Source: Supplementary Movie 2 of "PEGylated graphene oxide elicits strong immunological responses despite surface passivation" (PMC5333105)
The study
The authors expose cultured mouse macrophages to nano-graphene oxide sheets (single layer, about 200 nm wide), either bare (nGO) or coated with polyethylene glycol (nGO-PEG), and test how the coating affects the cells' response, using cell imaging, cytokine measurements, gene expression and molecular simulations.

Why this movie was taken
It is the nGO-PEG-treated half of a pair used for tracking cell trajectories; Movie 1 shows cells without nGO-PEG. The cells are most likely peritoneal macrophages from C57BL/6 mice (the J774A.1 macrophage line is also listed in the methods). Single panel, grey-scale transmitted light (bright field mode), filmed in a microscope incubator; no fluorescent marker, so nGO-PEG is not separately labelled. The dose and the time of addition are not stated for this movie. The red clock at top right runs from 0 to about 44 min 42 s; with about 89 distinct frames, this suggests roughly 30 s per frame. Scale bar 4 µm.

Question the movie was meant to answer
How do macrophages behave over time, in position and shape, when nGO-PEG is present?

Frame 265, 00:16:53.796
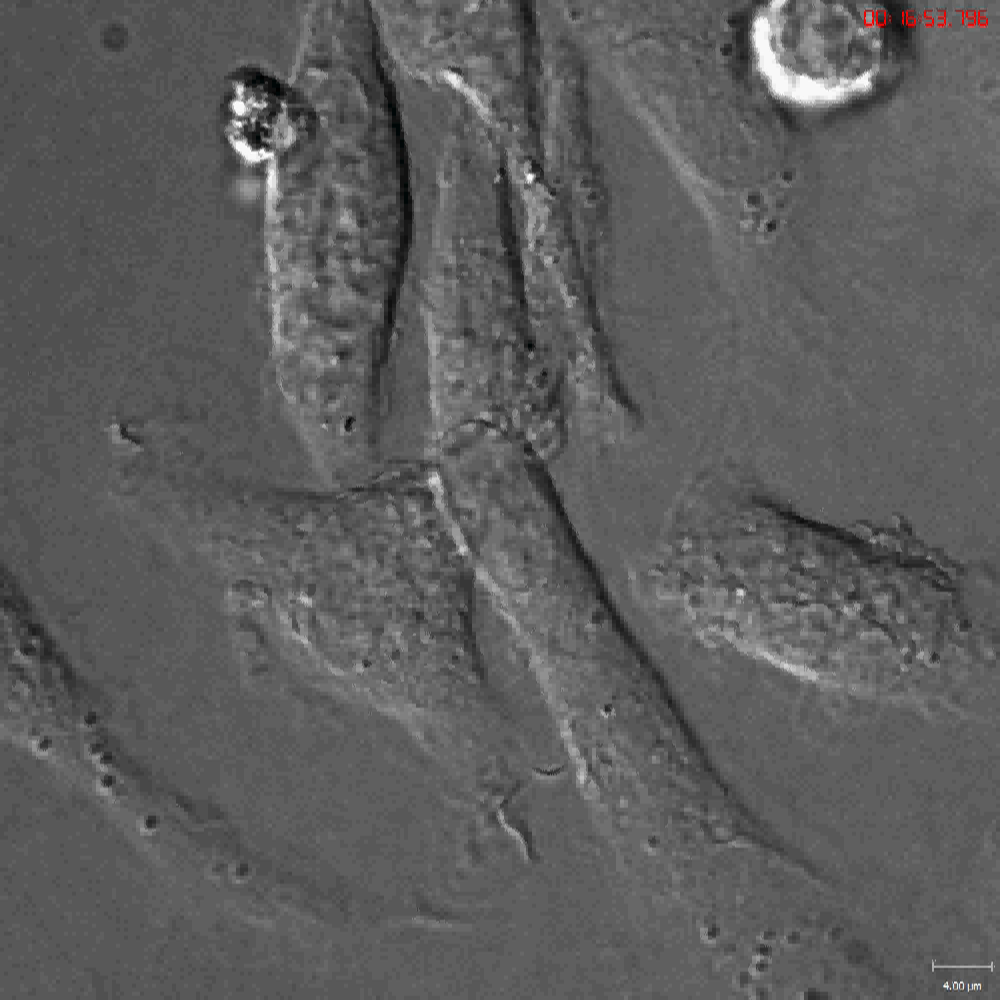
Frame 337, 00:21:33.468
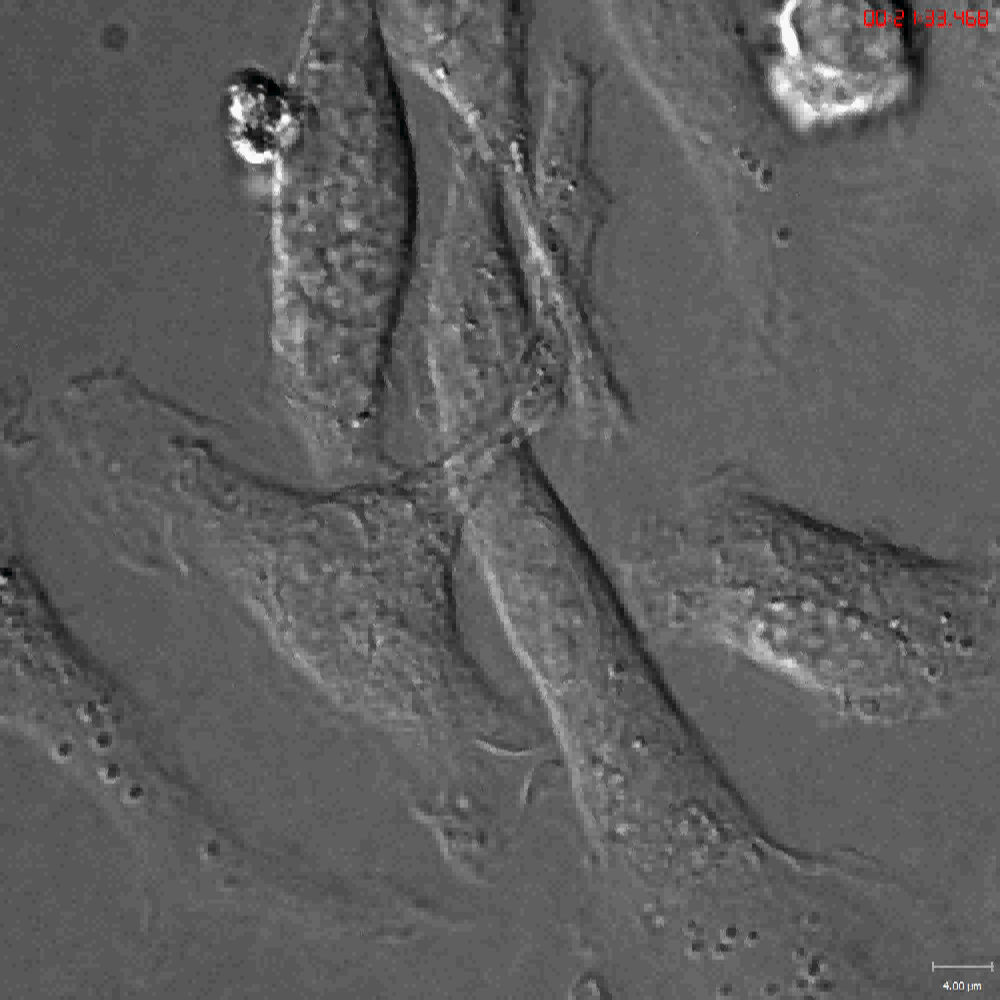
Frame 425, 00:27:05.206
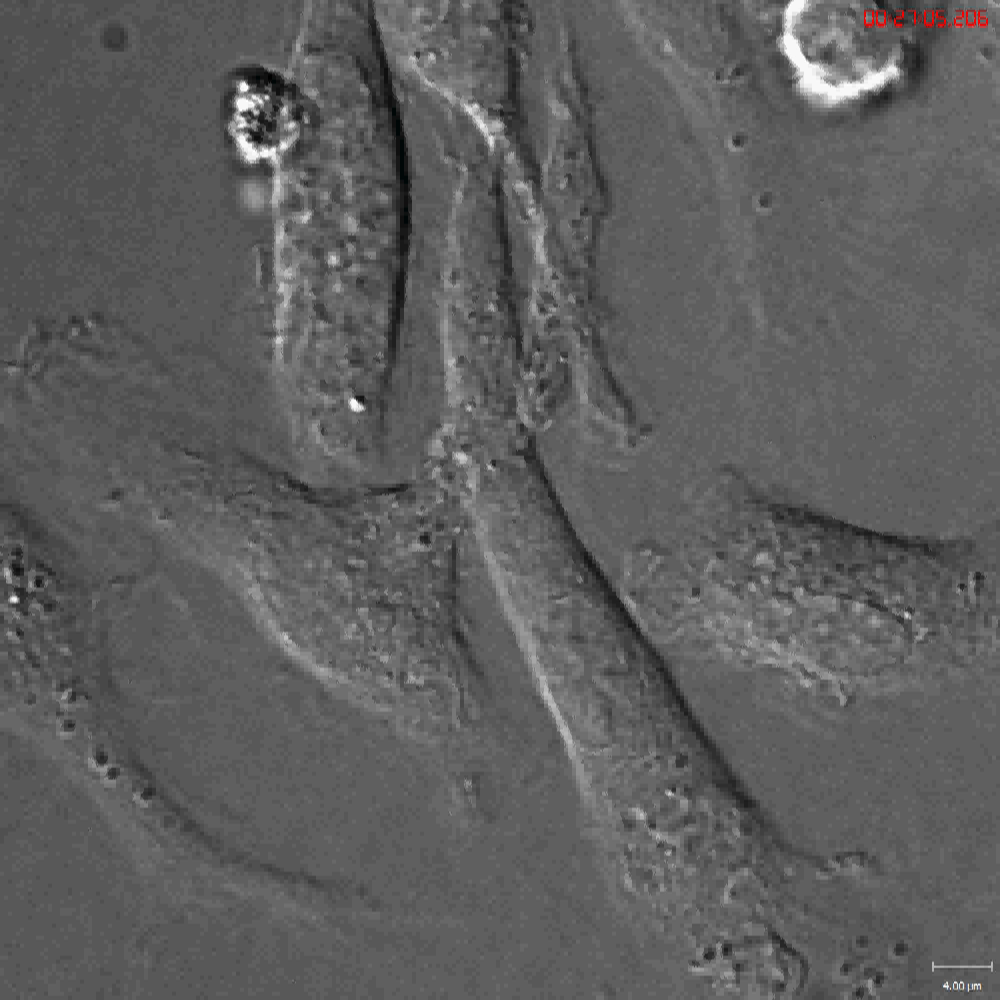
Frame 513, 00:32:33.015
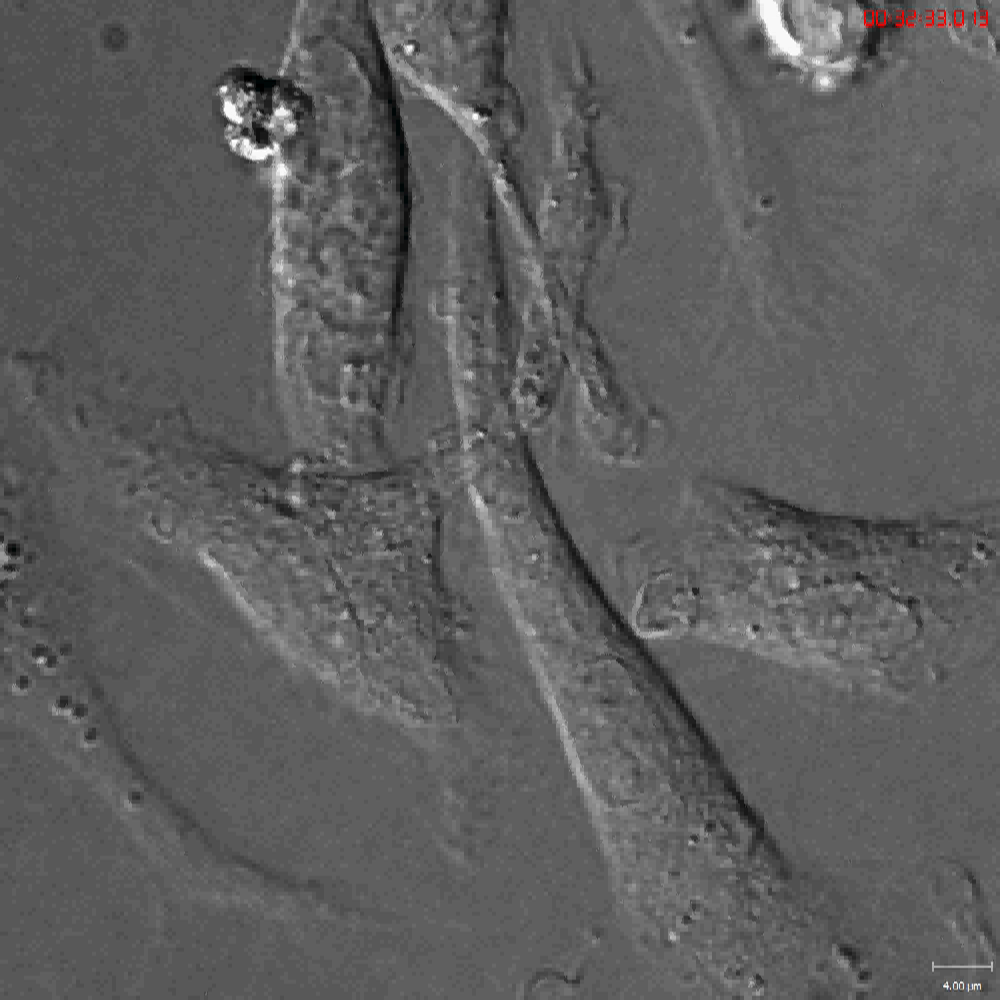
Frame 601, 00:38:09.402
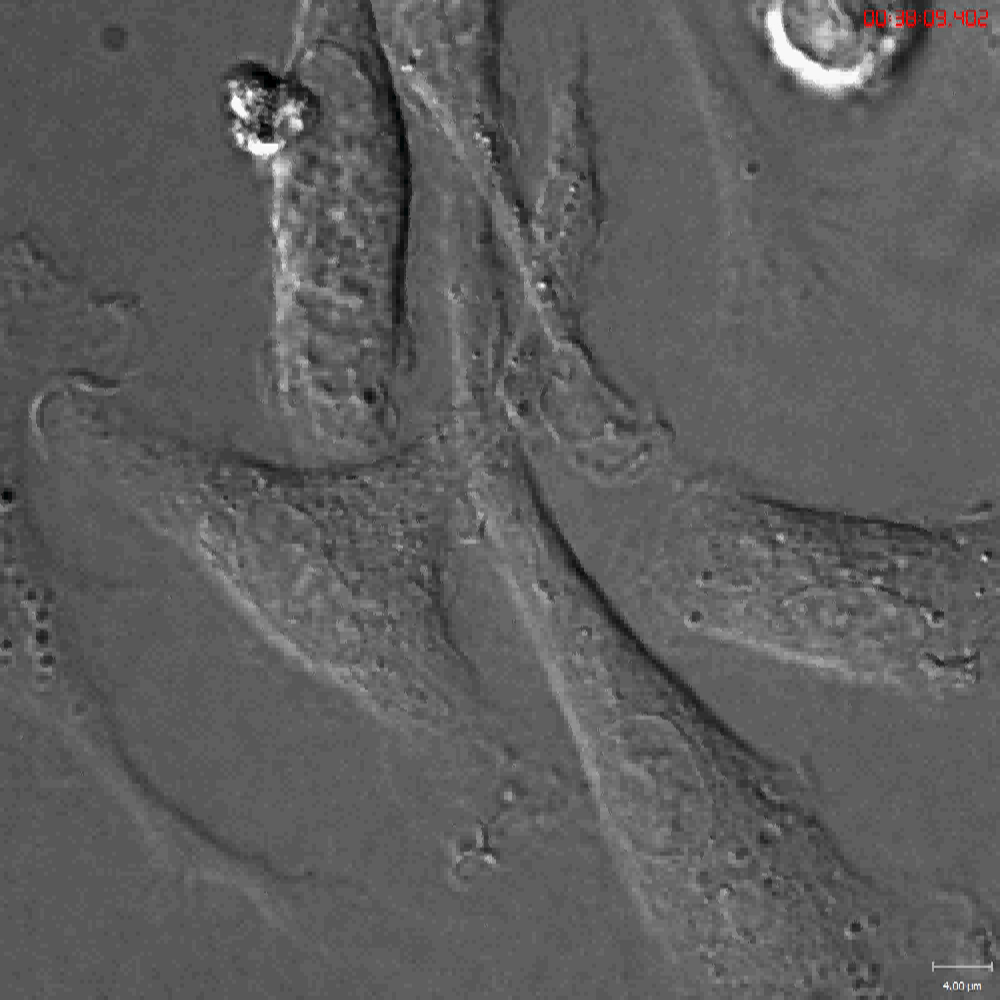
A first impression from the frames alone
A cell body and probable nucleus seem to pass through a neck bridged by another cell, leaving a taut ribbon behind. Seen: until about frame 222 the middle spindle and lower cell are two thick lobes meeting at a narrow X-shaped crossing, with a dark line from the lobed cell spanning it. Between about frames 242 and 282 the middle spindle loses its wedge tip and the narrow apex of the lower cell fills out. An oval outline then travels down the lower cell for the rest of the movie, while the middle spindle thins to a straight ribbon of roughly 3 µm. Inference: one long cell moves its nucleus and cytoplasm through a local constriction, perhaps formed or covered by the lobed cell's margin, instead of dragging its rear in first. Known: a nucleus often limits passage through tight gaps, and rear contraction or frontal pulling can move it. A cell-made constriction on a flat open surface would be less familiar than a matrix pore. The alternative is two cells sliding past each other.

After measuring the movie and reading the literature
Macrophage contents slide under a neighbour's bridge
In one event, a long macrophage on a dish appears to move its contents, probably with its nucleus, forward beneath a strip of a neighbouring cell, leaving a thin tail; no squeezing could be measured, and the pinched look comes largely from the strip crossing over.

First, what could not be tested: there is no nuclear or membrane dye and no z-stack, so whether the oval is a nucleus, where one cell ends, and which cell lies on top remain inferences. This is one event in one cell, in one of two movies.

The first reader saw a cell body and probable nucleus pass a neck bridged by another cell. Movement through the crossing is supported; the neck is not.

The movie holds one new image about every 30 s. I straightened it along the two lobes. The upper spindle thins from about 8 µm to a 2.6-2.8 µm ribbon, while a wave of widening travels down the lower lobe at 1.3 µm/min. An oval with a clear rear cap follows at about 1.1 µm/min, at the speed of the surrounding texture. At about 10 by 5 µm it fits the area of the paper's stained nuclei, about 40 µm2.

Do the lobes belong to one cell? In a scan of the crossing, 5 of 17 overlapping time windows beat every shuffle, in about two separate passages; 12 did not. The same test in five control strips slightly beat its null in 2, although the main strip scored higher than any of them (0.43 against at most 0.31). Granules also emerge from the crossing one by one. The lower lobe shows no nuclear outline before frame 241 and the final ribbon holds no oval. I infer one cell moving its body into a front already laid down, 80% likely. That the oval came from the upper lobe is 70% likely: it is hidden at the crossing and its track above is weak.

The outline at the crossing before the event is 73-96 px wide, similar to the lobe below, though a neck hidden under the strip is not excluded. The X shape comes from a diagonal line continuous with the lobed neighbour's margin. It vanishes between frames 241 and 249, and a similar line returns at 289-337 without stopping the motion. The fill-out is partly real widening (84 to 100 px) and partly uncovering. A speed jump at that moment is contaminated by the line's own movement, so a gating role is untested.

The control field has no such event. The paper shows this field in Supplementary Figure 5 and plots migration in Figure 2e and Supplementary Figure 6, without describing the translocation. Nuclear passage past yielding neighbours is known. What is left as new is only the setting. Nothing here links the event to nGO-PEG.

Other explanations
(a) Two cells, the lower one's nucleus emerging from beneath the upper spindle: 18%. For: the oval's passage is not seen directly; a dark line separates the lobes before f241; control strips show the track test is not fully specific. Against: structures cross and the upper cell would have to empty with nowhere to go.
(b) A cell-made constriction that squeezes the nucleus: 15%, overlapping the one-cell reading. For: flow above is slow (2-5 px/step) and 13.5 px/step at s=460 in f225-289, close to the line's withdrawal; a hidden neck is not excluded. Against: no neck in the outline; the line's own movement contaminates that window; motion below goes on at about 8 px/step while a similar line is back.
(c) Drift, focus or repeated frames: under 2%. Repeats removed; crossing stays put while structures move hundreds of px. The one drift measurement used a cell that itself moves, so it is not a clean control.
(d) The diagonal line is the upper cell's own tip overlying the lower lobe: 20% for f121-217; it changes the layering, not the flow.

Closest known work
Nearest opened: PMC11894099 (passages). Drosophila leukocytes deform labelled nuclei in tissue confinement and vessel-wall crossing, with rear myosin and actin, and neighbouring cells yield. Same: an immune cell moving its nucleus past other cells. Differs: true 3D confinement and measured squeezing. Left as new: only the setting, one unlabelled mouse macrophage on a flat dish under one thin cell strip, with no measured squeeze.
PMC11338266 (passages): cancer cell nuclei cross hydrogel channels by pulling then pushing. Same: nucleus moved into an extended front. Differs: artificial walls, labelled nuclei.
Search abstracts only: PMC4796365 (dendritic cell nuclei in constrictions), PMC8735623 (Drosophila macrophage infiltration), PMC7463699 (nucleus at the rear of spreading fibroblasts).
I found no paper with this exact setting, but the search matches titles and abstracts only.

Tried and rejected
Coarse-texture energy as a nuclear marker: lower-lobe values lie near background (4.2), so it could not separate nucleus from cytoplasm. First rear-cap path stuck on the stationary strip line; refitted with a minimum speed, still weak above the crossing. Spatial controls for the track test: 3 of 5 did not beat their null and 2 slightly did, so I no longer treat one track score as decisive. Width at s=350 is unreliable, as the tracker jumps to the vesicle-filled strand. Drift from a left-hand crop is confounded by cell movement. Area balance not tested.

